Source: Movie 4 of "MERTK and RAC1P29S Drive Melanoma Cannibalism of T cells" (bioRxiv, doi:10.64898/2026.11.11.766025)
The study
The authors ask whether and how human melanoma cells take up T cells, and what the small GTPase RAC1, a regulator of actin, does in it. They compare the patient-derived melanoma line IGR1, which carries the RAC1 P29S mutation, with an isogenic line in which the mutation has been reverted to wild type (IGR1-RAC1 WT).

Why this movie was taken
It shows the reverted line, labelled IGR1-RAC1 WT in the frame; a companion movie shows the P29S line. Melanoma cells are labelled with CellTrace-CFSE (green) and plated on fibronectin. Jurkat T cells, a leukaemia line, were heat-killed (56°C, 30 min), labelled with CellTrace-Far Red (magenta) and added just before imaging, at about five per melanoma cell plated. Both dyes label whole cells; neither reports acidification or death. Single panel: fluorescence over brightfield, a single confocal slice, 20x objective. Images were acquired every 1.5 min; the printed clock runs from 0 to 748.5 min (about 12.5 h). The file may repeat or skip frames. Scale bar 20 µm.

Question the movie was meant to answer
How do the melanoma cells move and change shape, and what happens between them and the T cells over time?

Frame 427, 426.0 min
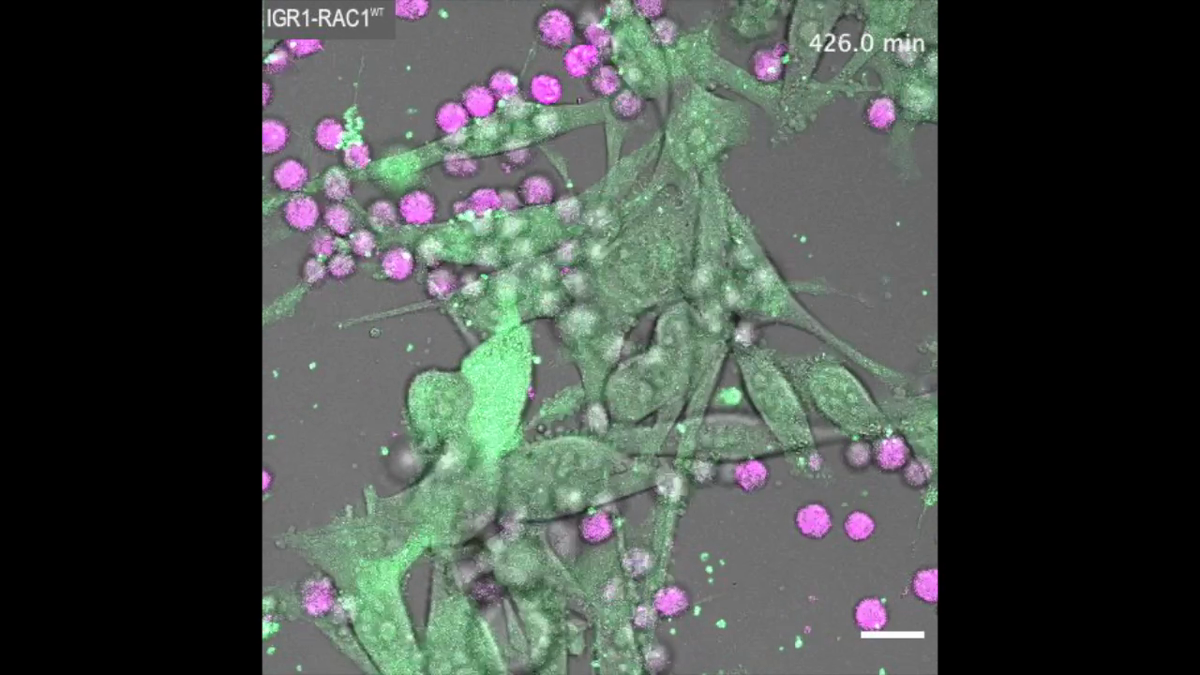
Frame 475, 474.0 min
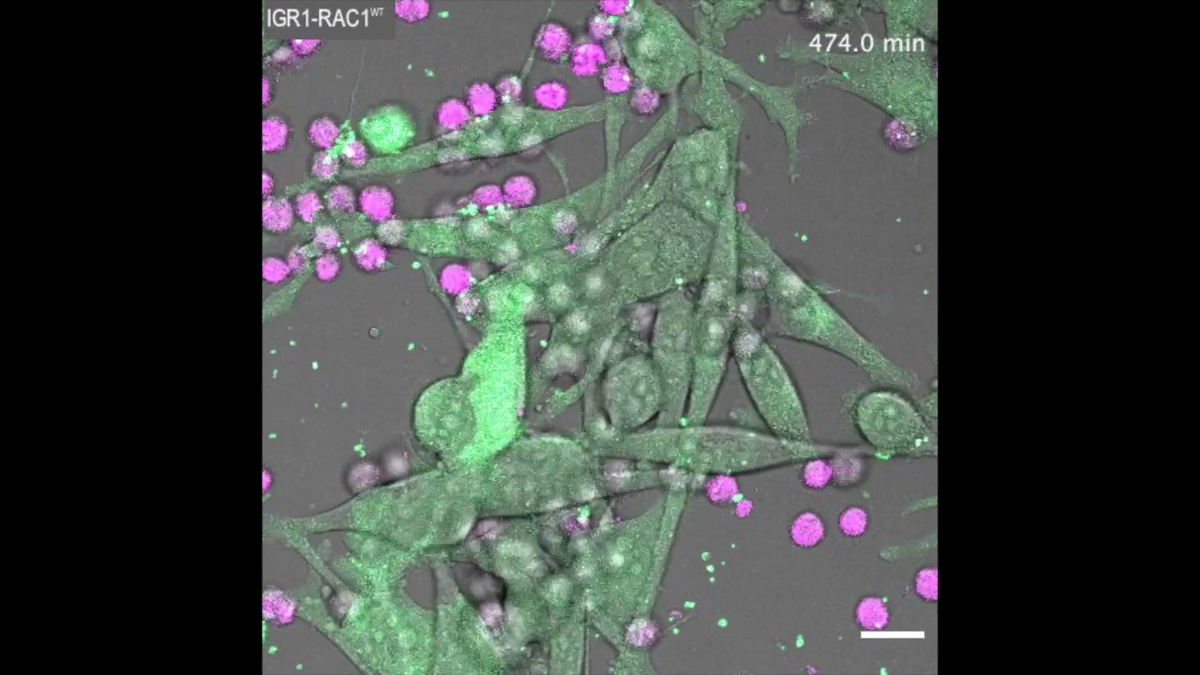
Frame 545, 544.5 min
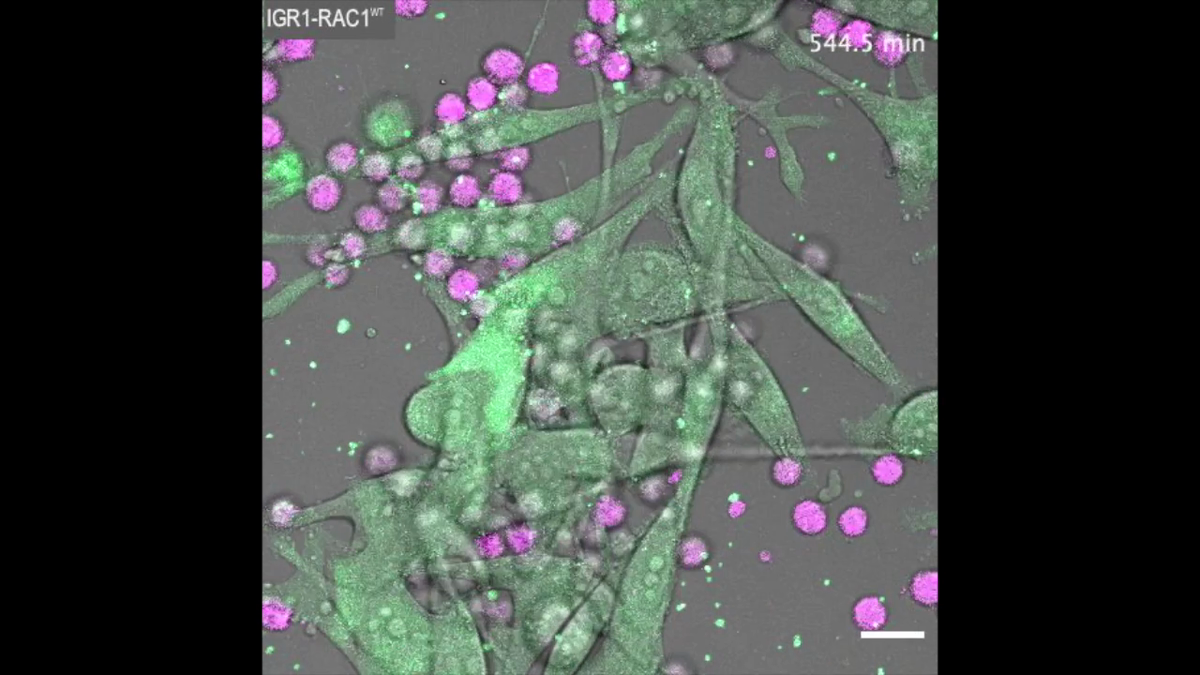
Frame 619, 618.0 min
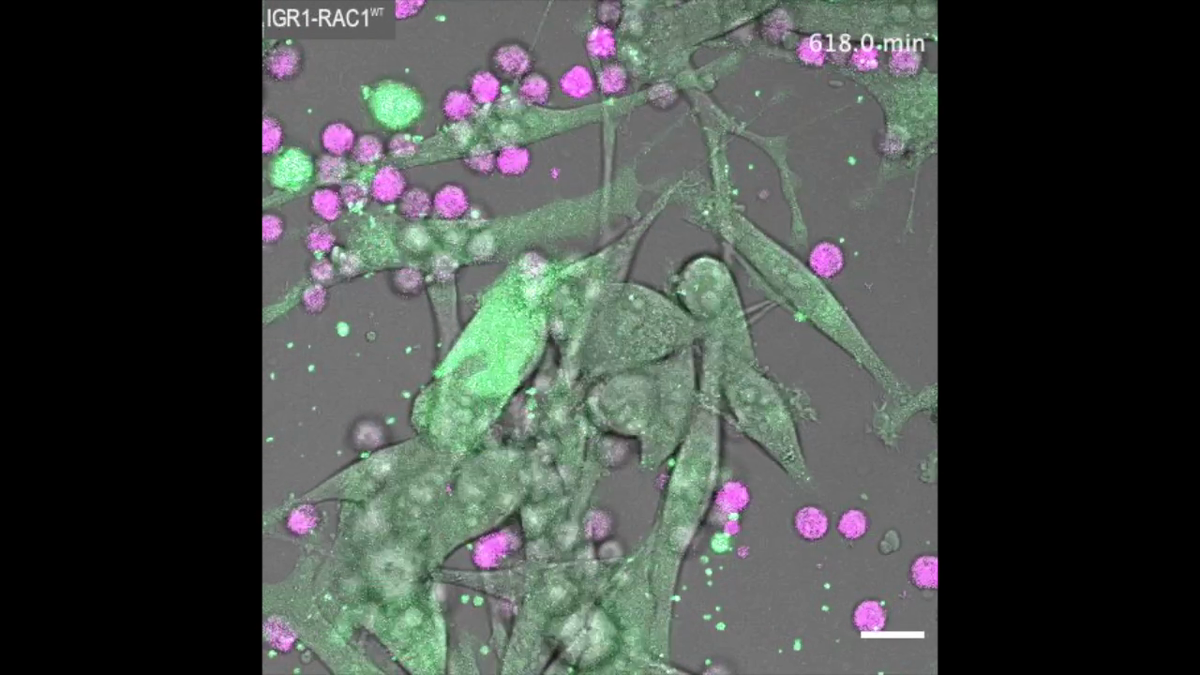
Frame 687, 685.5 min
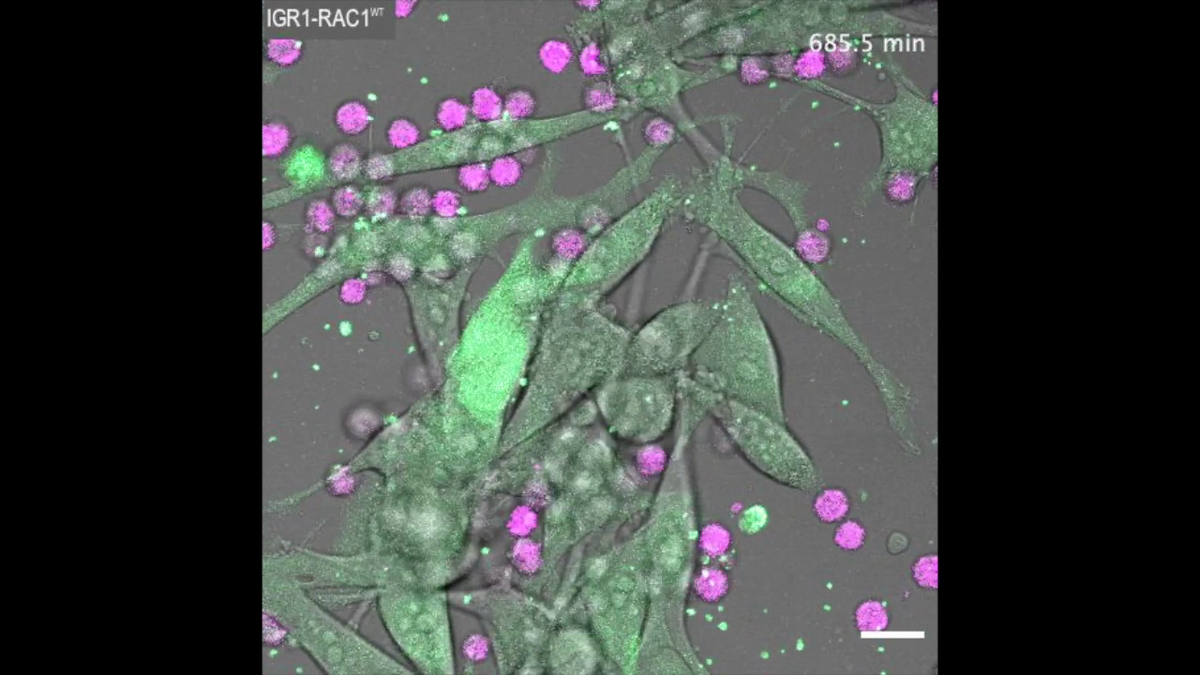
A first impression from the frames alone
Surface-held dead T cells are gathered into one compact raft, like receptor capping. At about 384-428 the pale T-cell-sized bodies are spread along the branched cell's body and arm, and others are strung along its outer process. By about 642-685 they form a dense patch over one part of the cell, and the long inner extension beside it is almost free of them, with a fairly sharp limit at frame 663. The patch persists to the end. T cells are known to 'cap' cross-linked receptors by actomyosin flow. A melanoma cell doing this with whole dead cells, without ingesting them, would be a distinct handling state between binding and uptake. Simple accumulation at the thickest or stickiest region, or the cell body sliding under fixed T cells, could also explain it.

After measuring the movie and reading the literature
Dead T-cell patch on a moving melanoma cell
On one melanoma cell the attached dead T cells do end up in a compact patch, but nearly half of the tracked bodies moved along with the cell's thick part, others lagged and three left for neighbours, and the same bodies had earlier moved the opposite way, so one-way capping is not supported, although no test here identifies the force.

What could not be tested comes first: the movie has one focal plane, no nuclear or actin marker and no drug, and my attempt to measure shortening of the cell's left process failed. The force behind the motion is therefore unknown, and everything below concerns one cell.

The reverted melanoma cells hold many heat-killed T cells. On one branched cell these look scattered at about 400 min and packed by about 650, beside a bare arm. The first reader suggested capping, the one-way gathering of cross-linked surface molecules. The patch and the bare arm are real.

Tracking shows a less orderly route. Between frames 385 and 471 many bodies moved outward; 9 of 9 of those that moved left by more than 7 µm and could be followed came back over the next 100 frames. Seven bodies followed to 661 end about as spread (RMS 18.5 µm) as at 385 (19.4), although their span along the cell is shorter (54 to 43 µm). So the scattered start is partly a transient stretch.

The patch itself forms after 571, when the cell's thick green region slides left. Of 16 bodies tracked from 571 to 621, seven moved left 14-19 µm with it (it moved 21), six lagged at 3-10 µm and were caught up, and three went the other way, onto the bright cell or its neighbours. By 641 only 3 of 13 matched the region within 2 µm. The arm is thus bare because the cell body left it and its last tracked bodies were lost to neighbours, not because they were swept into the patch.

Some measurements go against this reading. Over 471-571 the thick region hardly moved, yet 6 of 17 bodies shifted 17-26 µm right, two of them lying on the cell body (10, 28); over 385-471 8 of 21 moved further left than it did. Either the process stretches and shortens (the fork seems to follow, by eye), or the green region is a poor marker of the cell body, or the surface moves. The approach of body 49, about 0.27 µm/min, is a tenth of bead transport on 3T3 lamellipodia.

Two pale bodies became bright again, as expected when a body moves in and out of the slice; ingestion of others is not excluded. Several patch members lie beside the cell.

The paper does not describe this; Fig. S1D shows the field without comment, and Fig. 1 shows low but non-zero WT uptake. I saw no similar patch in Movies 3 and 7, by eye. The most likely reading is an ordinary one: sticky dead cells collecting on a cell that moves and changes shape.

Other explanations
Active inward transport by cortical or membrane flow (about 15%): for, the 471-571 shifts above; body 49 approaches the ridge at about 0.27 µm/min. Against, 9 of 9 bodies had just moved the other way; touching bodies get no closer; 3 of 3 arm-side bodies leave away from the patch. Flow that reverses is not excluded.
Pulling or crowding by neighbours (about 20%, can coexist): for, bodies 49 and 6 stay nearly still as the cell body passes and look hooked on a crossing process, and the upper cell shares bodies in the gap (by eye). Against or untested: who pulls was not measured.
Focus/overlap artefact alone (about 5%): several rim bodies (18, 43, 245, 29) are beside rather than on the cell, which exaggerates one raft; tracks rule this out as the sole cause. 
Ingestion of some bodies: cannot be excluded in one slice; Fig. 1D shows roughly 12% of WT cells with engulfed material after a day.

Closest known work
Nearest opened: PMC5299216. Beads bound at the lamellipodial edge of 3T3 cells move rearward at 46.6 nm/s (2.8 µm/min), driven mainly by actin polymerisation. Same: surface-bound objects move inward. Differs: here about ten times slower, reversing, cell-sized dead bodies, no actin measurement. 
PMC12849310 (opened): in Dictyostelium, beads show no net displacement although the cortex flows. 
PMC10453162 (opened): melanoma lines ingest heat-killed melanoma cells; unengulfed cells are lost in washing and surface movement is not followed. 
Not opened (abstracts only): PMC2518865 (virus particles moving along protrusions), PMC3522601 and PMC11790904 (soma translocation). 
Left as new: only that whole, apparently uningested dead T cells ride on and collect along one moving melanoma cell.

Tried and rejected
First ridge trace jumped to the bright neighbour; its ridge numbers were discarded and redone. Fork segmentation as a test of process shortening was unstable and is not used. Nearest-neighbour spacing is insensitive because bodies already touch. Correlation with the ridge is not specific: unrelated drifting bodies reach |r| 0.96, so displacements are used. Possible track swaps: 201 before 521; 10 at 621 (continues as 456); small shifts of window smoothing change single values by 1-2 µm between checks.

